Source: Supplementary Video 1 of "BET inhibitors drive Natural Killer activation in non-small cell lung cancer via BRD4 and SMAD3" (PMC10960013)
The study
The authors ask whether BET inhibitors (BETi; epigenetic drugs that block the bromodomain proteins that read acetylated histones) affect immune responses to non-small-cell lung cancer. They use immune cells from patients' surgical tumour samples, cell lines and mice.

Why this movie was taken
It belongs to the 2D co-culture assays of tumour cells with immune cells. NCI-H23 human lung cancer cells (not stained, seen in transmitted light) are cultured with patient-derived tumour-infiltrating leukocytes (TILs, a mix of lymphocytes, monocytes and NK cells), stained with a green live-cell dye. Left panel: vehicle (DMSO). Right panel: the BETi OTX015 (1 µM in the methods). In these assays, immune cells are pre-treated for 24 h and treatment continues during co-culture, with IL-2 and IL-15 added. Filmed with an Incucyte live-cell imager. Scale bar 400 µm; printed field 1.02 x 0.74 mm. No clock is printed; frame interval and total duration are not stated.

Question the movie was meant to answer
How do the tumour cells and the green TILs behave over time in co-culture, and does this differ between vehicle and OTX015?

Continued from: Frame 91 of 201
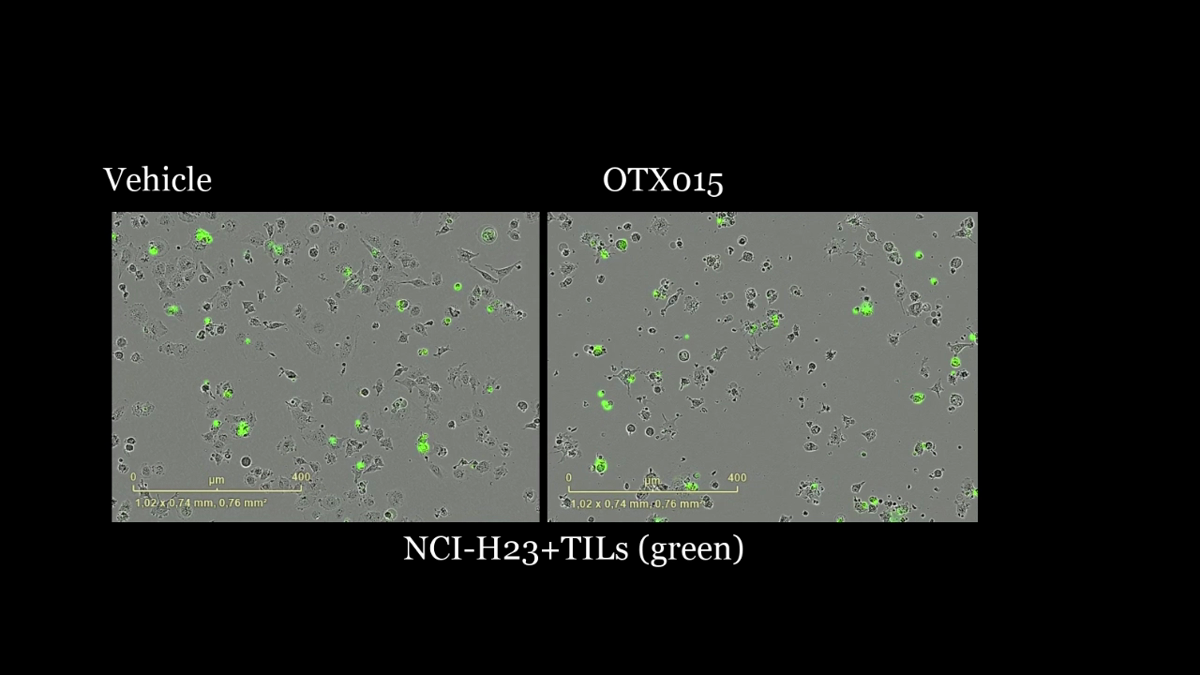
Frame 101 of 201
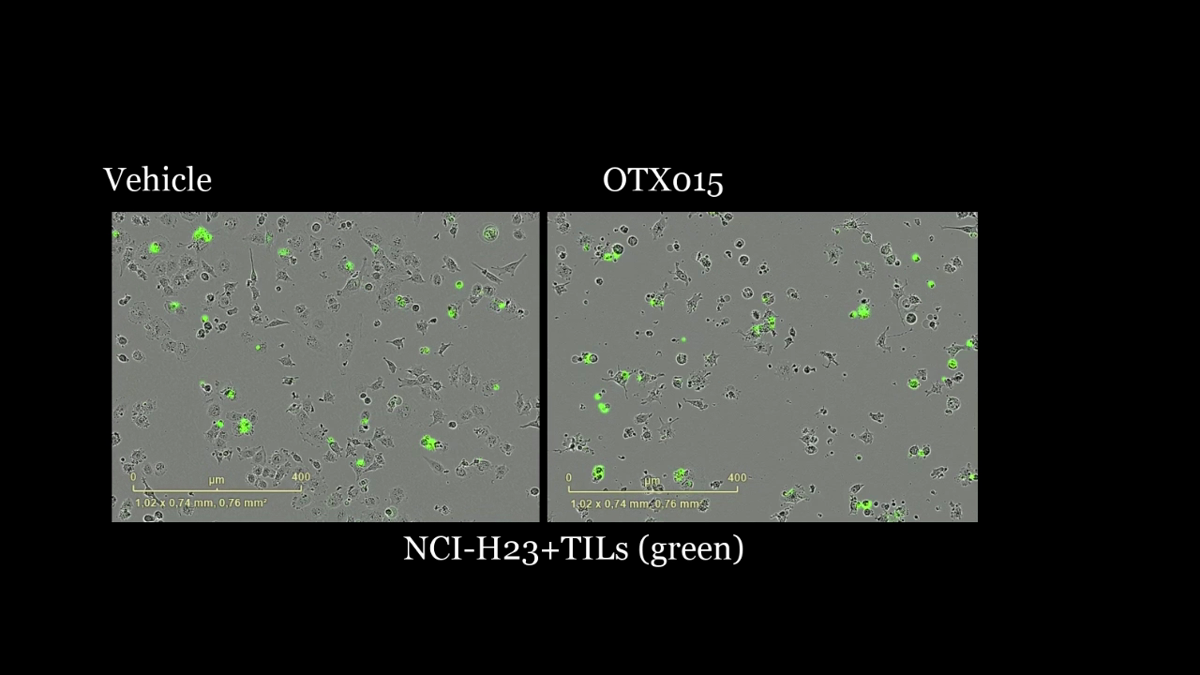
The vehicle culture gives another clear sign of tumour-cell proliferation: near its right edge, a smooth round cell has been replaced by two adjacent, similarly sized spreading cells. This fits mitosis followed by re-adhesion of daughters. The dark-rimmed, dye-bearing round cell has apparently become flatter and granular, weakening early injury as its explanation.

TILs continue probing targets. One has apparently moved onto a tumour cell that is now spread and granular, and another has shifted to its target's edge. The large labelled cluster lower in the vehicle field now abuts a neighbour that has become smaller and darker, so contact-associated injury or phagocytic capture is possible there.

With OTX015, a joined compact pair has given way to a spiny, spread cell, indicating continued adhesion. A smooth round cell has become lobed, which could be apoptotic blebbing, re-attachment or clustering. Elsewhere, dye has shifted from a round cell to its border, probably through TIL movement. Cell cover keeps rising with vehicle and stays flat with OTX015, so new vehicle cells are outnumbering any that are lost.

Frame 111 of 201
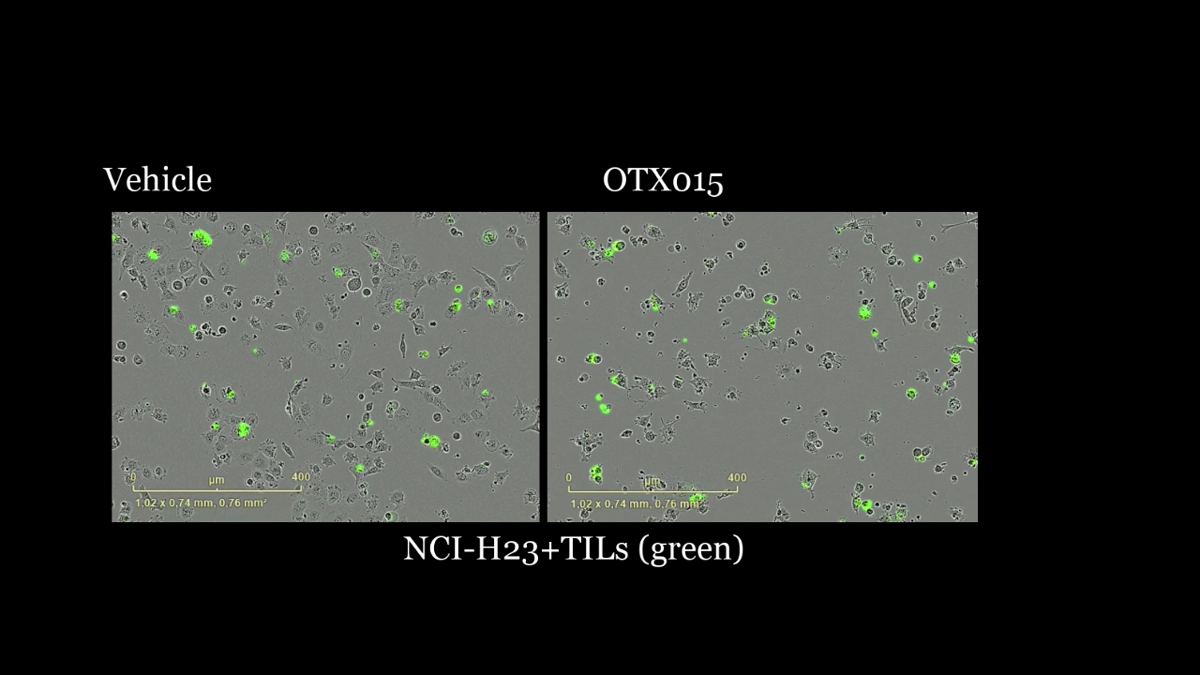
Tumour cells in both wells are still reshaping under TIL contact, and the OTX015-treated cells keep substantial motility and adhesion. Where a smooth round cell lay in the upper right of that field, a long cell with a trailing process now stretches out; another round cell has given way to an irregular, granular one. Both fit re-adhesion after rounding, though neighbours could have moved in. A spread, dye-bearing cell has contracted into a tailed shape while its dye shifted to one edge, probably because the attached TIL moved. A small labelled cell has left its large partner, and one has appeared just below, probably the same cell. Elsewhere, an irregular cluster has become three smooth round cells, which could be mitotic rounding or loss of adhesion.

In the vehicle well, a large, pale, smooth sphere now lies against a TIL. Mitosis is possible, but swelling before lysis would look similar. A long spindle has also vanished from its site, while new spindles lie elsewhere. Neither well shows clear net tumour-cell loss.

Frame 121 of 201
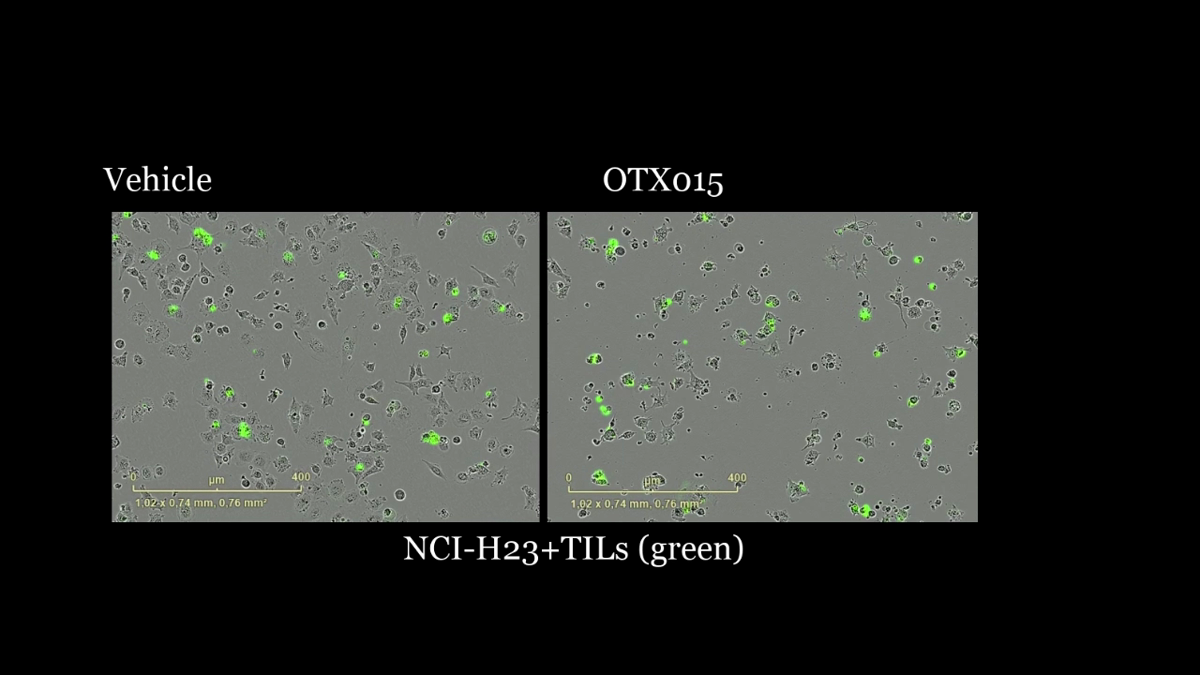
The OTX015-treated tumour cells show contraction under TIL contact over this interval. A broad, spiny cluster with small dark bodies on it has apparently pulled into a compact, rounded body with a short tail and dye at its edge, and a tapered cell just above has rounded with its dye at one margin. Granzyme-driven apoptosis could cause such contraction, but so could mitosis or ordinary retraction. Beside another cell a pale, bubble-like body has appeared, possibly a membrane bleb. Nearby, a joined, long-branched pair has separated into a small dye-bearing cell and a spiny, still-attached one.

In the vehicle well, a lone TIL has apparently docked on a granular tumour cell, and another now sits between two spread cells. The pale sphere beside its TIL has become an irregular cell with a short tail at the same site, which fits re-attachment and argues against lysis.

Cells now cover about 39% of the vehicle field and 26% of the OTX015 field; less proliferation or adhesion under BETi, more killing, or initial differences could contribute.

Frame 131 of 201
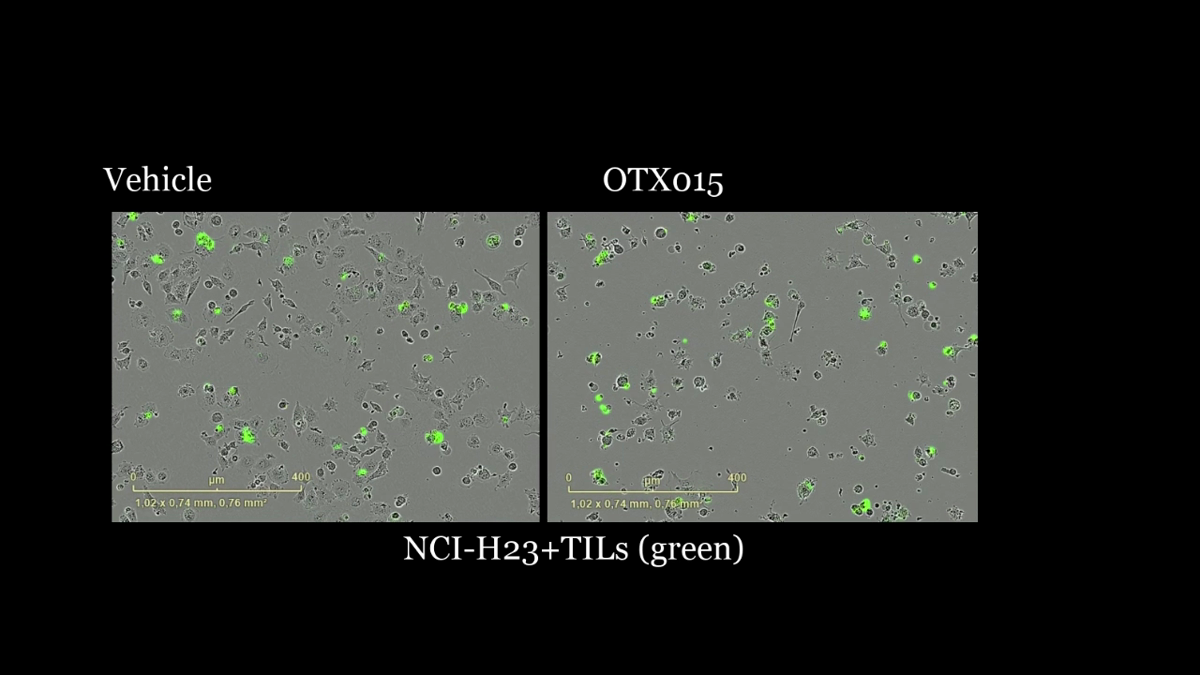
TILs can leave one tumour cell and engage another, and the vehicle well shows this best over this interval. A labelled cell that sat on the edge of one granular tumour cell has apparently joined a second labelled body on the neighbour below. The cell it left is compact but still attached, so that contact did not cause visible lysis. On a nearby spiny cell, dye has shifted from the upper edge to the cell body, as a crawling TIL would produce, while its target keeps its protrusions.

With OTX015, a compact labelled body beside a smooth round cell has become elongated and granular, with patchier dye; a spreading macrophage, a rearranging cluster or a dying labelled cell would fit. Lower down, a granular, dye-bearing cell has become smooth and round with dye capping one side, either mitosis or early injury. Below it, small labelled cells barely moved. A long-tailed cell in mid-field shows that protrusion continues.

Flat cells remain commoner with vehicle, but killing is still unproven.

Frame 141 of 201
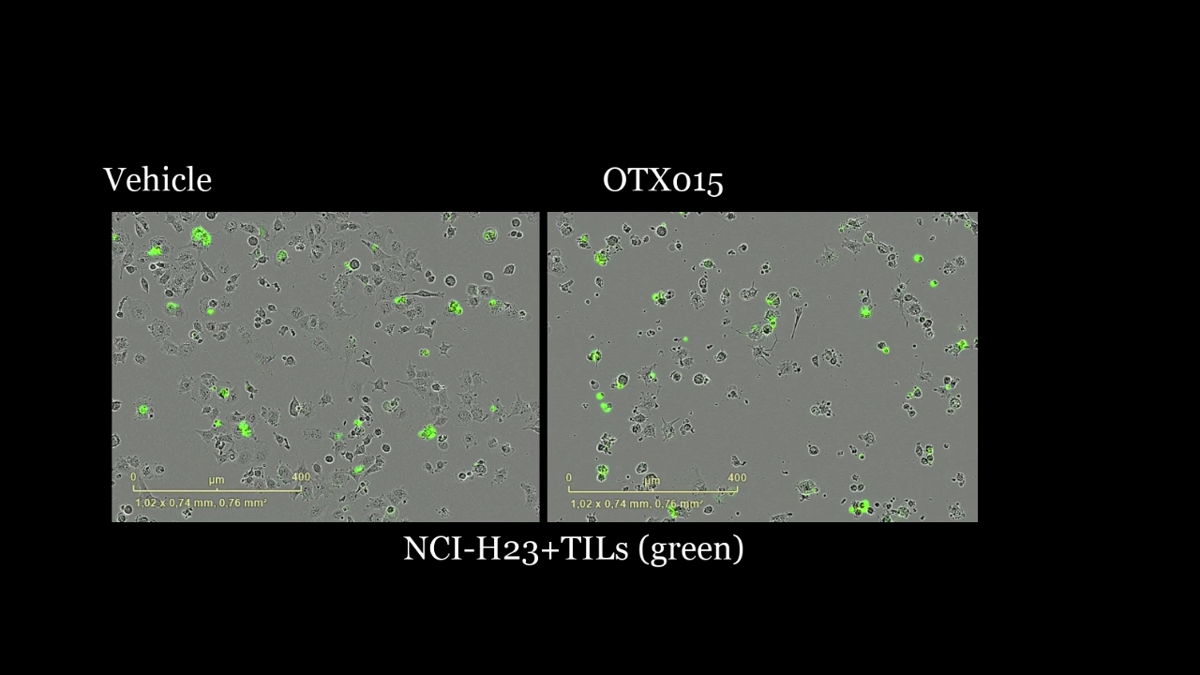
The vehicle tumour cells remain split between well-spread and contracting cells. In the middle of that field, several slender cells, including a long spindle, have given way to compact cells, a tight group of small round ones and a few dark, irregular bodies. Near the right edge, two spread cells have rounded up into compact, smooth bodies with no TIL on them, which fits mitotic entry. Detachment or apoptosis could explain some of the others. Nearby flat, granular cells stay adherent, so damage is not general.

TIL contact again has mixed outcomes. A granular vehicle cell beside a TIL has been replaced by a smooth sphere with the TIL still at its side, either mitotic rounding or early injury. Lower down, the tumour material around another TIL has become one spiny, attached cell with the dye over its centre. A compact labelled body has stretched along the base of a spindle, as a crawling leukocyte could.

With OTX015, one cell has grown long, branched processes, and near the lower edge a smooth round cell has been replaced by two smaller, equal-sized round cells touching each other. That pair probably arose by division, so the drug has not stopped cycling in every cell.

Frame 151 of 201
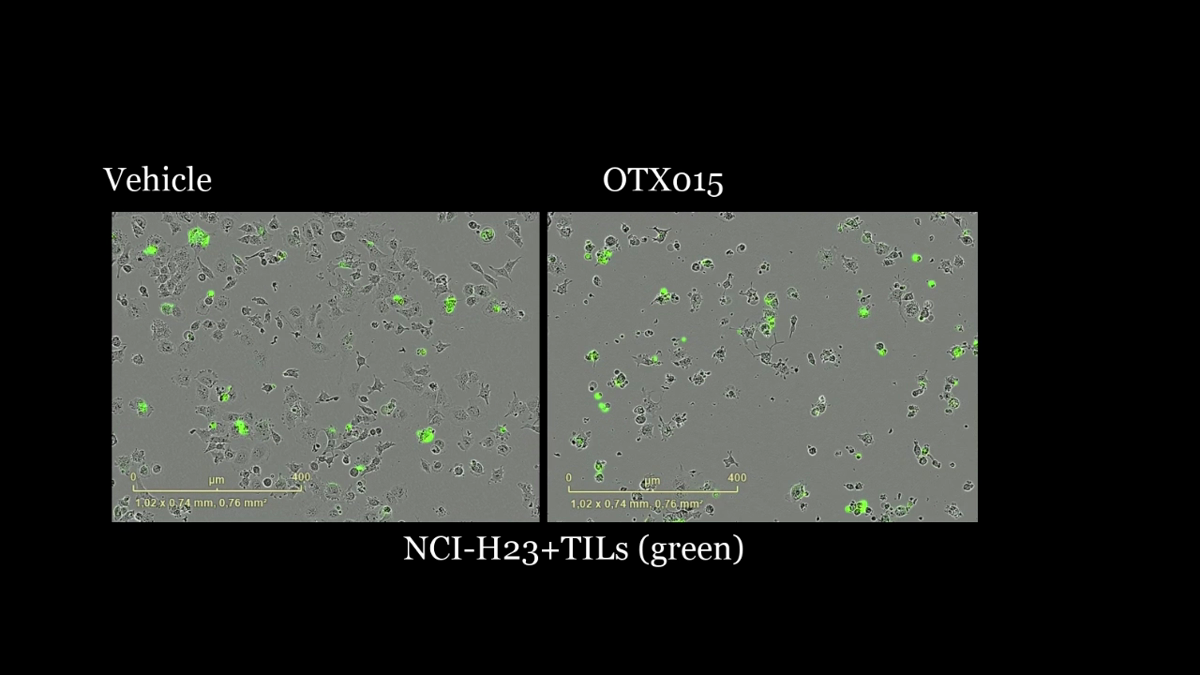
The vehicle tumour cells are still proliferating while TILs patrol them. Near the right edge of that field, two compact, lemon-shaped cells have each been replaced, at the same site, by a pair of slender cells touching end to end. This fits two near-simultaneous divisions, with daughters re-adhering and crawling apart after cytokinesis, and again shows that compaction need not mean injury. Lower down, the TIL on a spread cell has shifted to a spiny one below, or its host migrated with it; the carrier remains attached.

With OTX015, the outcome looks different at one contact. A smooth round cell with dye capping its edge has become irregular and is ringed by small dark bodies, with no obvious daughter pair. Apoptotic blebbing after TIL attack is possible, but leukocytes gathering or re-attachment could look the same. The small labelled cells beside it have barely moved. Another dye-bearing cluster has apparently re-spread into a spiny cell, while the mid-field spindle has shortened. The widening contrast could therefore reflect slower tumour growth as much as killing.

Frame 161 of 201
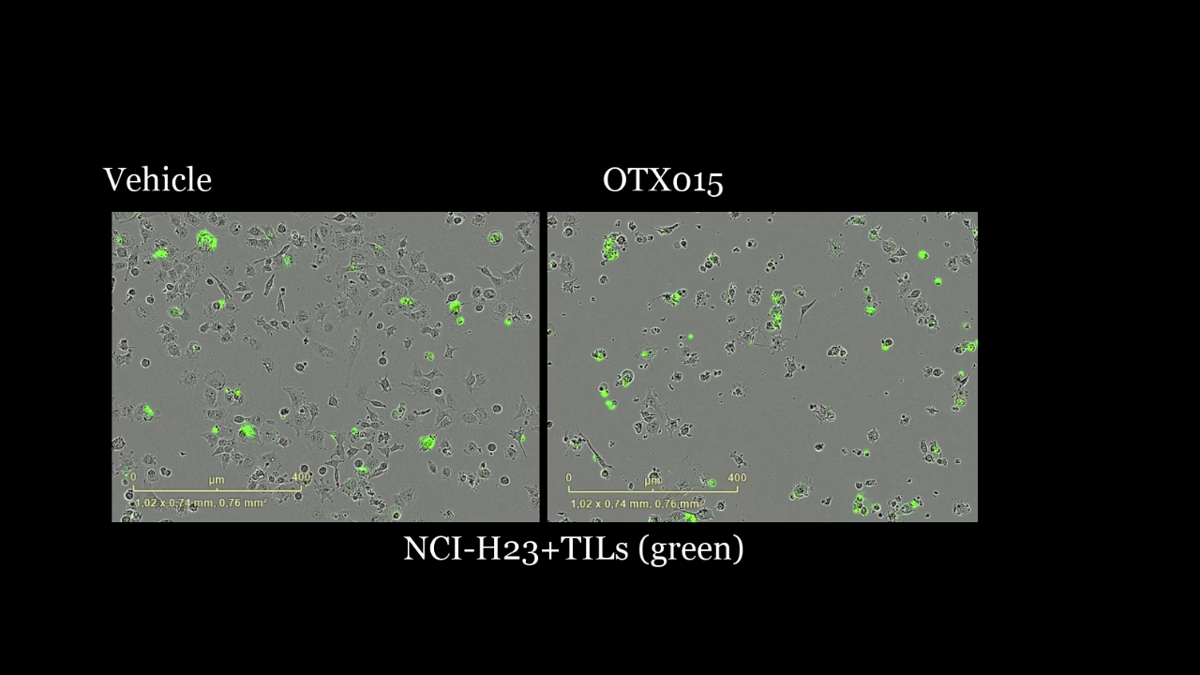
TILs keep working around their targets, and one OTX015 contact now looks damaging. The contacted cell I described as ringed by dark bodies has changed again: a pale, smooth bubble nearly 30 µm wide encloses a granular core, with dye still capping one side. Ballooning of a membrane-damaged cell would look like this, so it is the best candidate so far for contact-associated death, although one cell engulfing another could look similar.

In the vehicle well, allowing for a small shift of the whole field, a TIL perched on one pole of a round cell has slid to its side, as a crawling leukocyte prolonging contact would. Farther down, a spiny cell with a TIL at its edge has apparently rounded up and shifted with the TIL still attached, while a neighbour without visible dye has also become a refractile ball. TIL contact alone therefore does not explain rounding; mitosis or injury could.

A large labelled aggregate near the lower edge with OTX015 has split into dimmer, scattered patches, suggesting TIL dispersal or dye-cell breakdown. A long spindle has appeared near the lower left, so surviving cells can still elongate. The vehicle field remains denser and flatter.

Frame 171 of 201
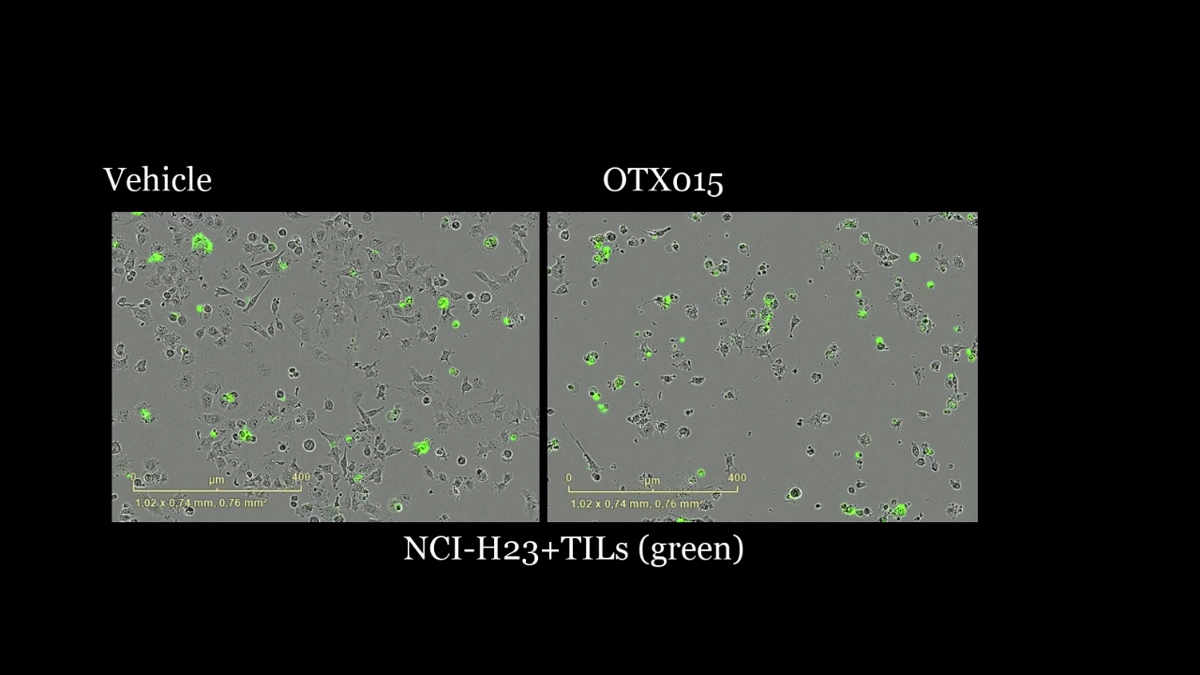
The vehicle tumour cells are still proliferating. A smooth round cell in the lower right has given way to two spiny, attached cells at the same site, which fits mitosis and re-adhesion of daughters. Two other cells have meanwhile become smooth spheres, one of them with a dark central bar that is probably a metaphase plate. A labelled body has slid partly off its target, exposing a spiny, still-adherent tumour cell.

With OTX015, the ballooned contacted cell has lost its pale bubble and shrunk to a lumpy body with dye spread through it and dark fragments alongside. No daughters have appeared, so death after TIL contact is now the likelier reading, although rearranging leukocytes could look similar. Nearby, a pale, ghost-like body with a small dye-bearing remnant has appeared, probably a swollen dying cell, possibly a TIL rather than a target. At the lower left, the tumour spindle has lengthened markedly, to about 145 µm, and its dye spot is gone, so its TIL has probably left; its cytoskeleton clearly still works. The crowded vehicle field therefore reflects ongoing growth, while killing under OTX015 is suggested at single contacts but unproven.

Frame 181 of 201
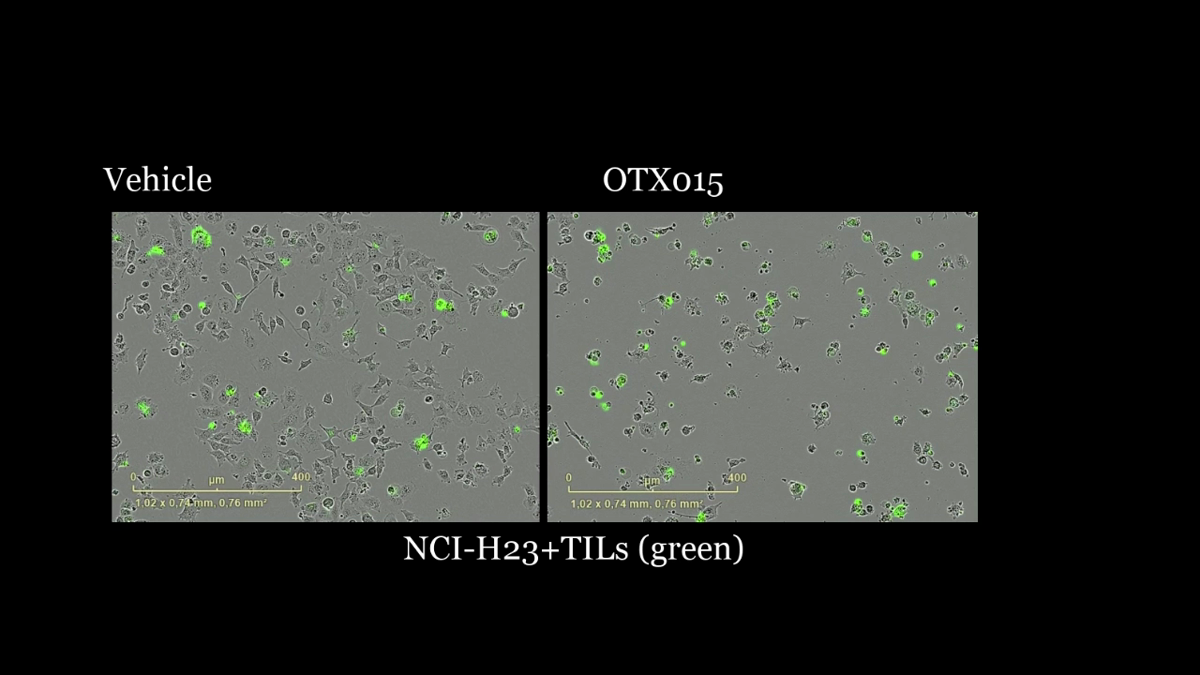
The vehicle tumour cells keep re-attaching and spreading while TILs stay on them. A refractile cluster in the middle of the upper field has given way to small spindle-like cells, which fits re-adhesion, perhaps of daughters after division. One TIL remains at the junction of two slender cells, which now form a V around it with long processes intact, so prolonged contact has not destroyed either. Lower down, a cluster of dye-bearing and dark round bodies has become one flatter, granular patch.

With OTX015, the lower-left spindle has withdrawn its lower end, from about 145 to 95 µm, but holds its upper tip and stays long. A spiny group above it now appears as compact, separate cells, and a smooth, dye-bearing sphere near the lower edge has become lobed and granular, either blebbing or re-attachment.

Dim label now covers about 18% of cell area with OTX015, against 5% with vehicle, and stationary, blistered bodies are brightening in place. Dying cells may be taking up released dye or becoming autofluorescent, so label no longer marks only TILs. Cells cover about 48% of the vehicle field and 25% with OTX015. That fits restrained growth, killing or both; lysis is still not directly shown.

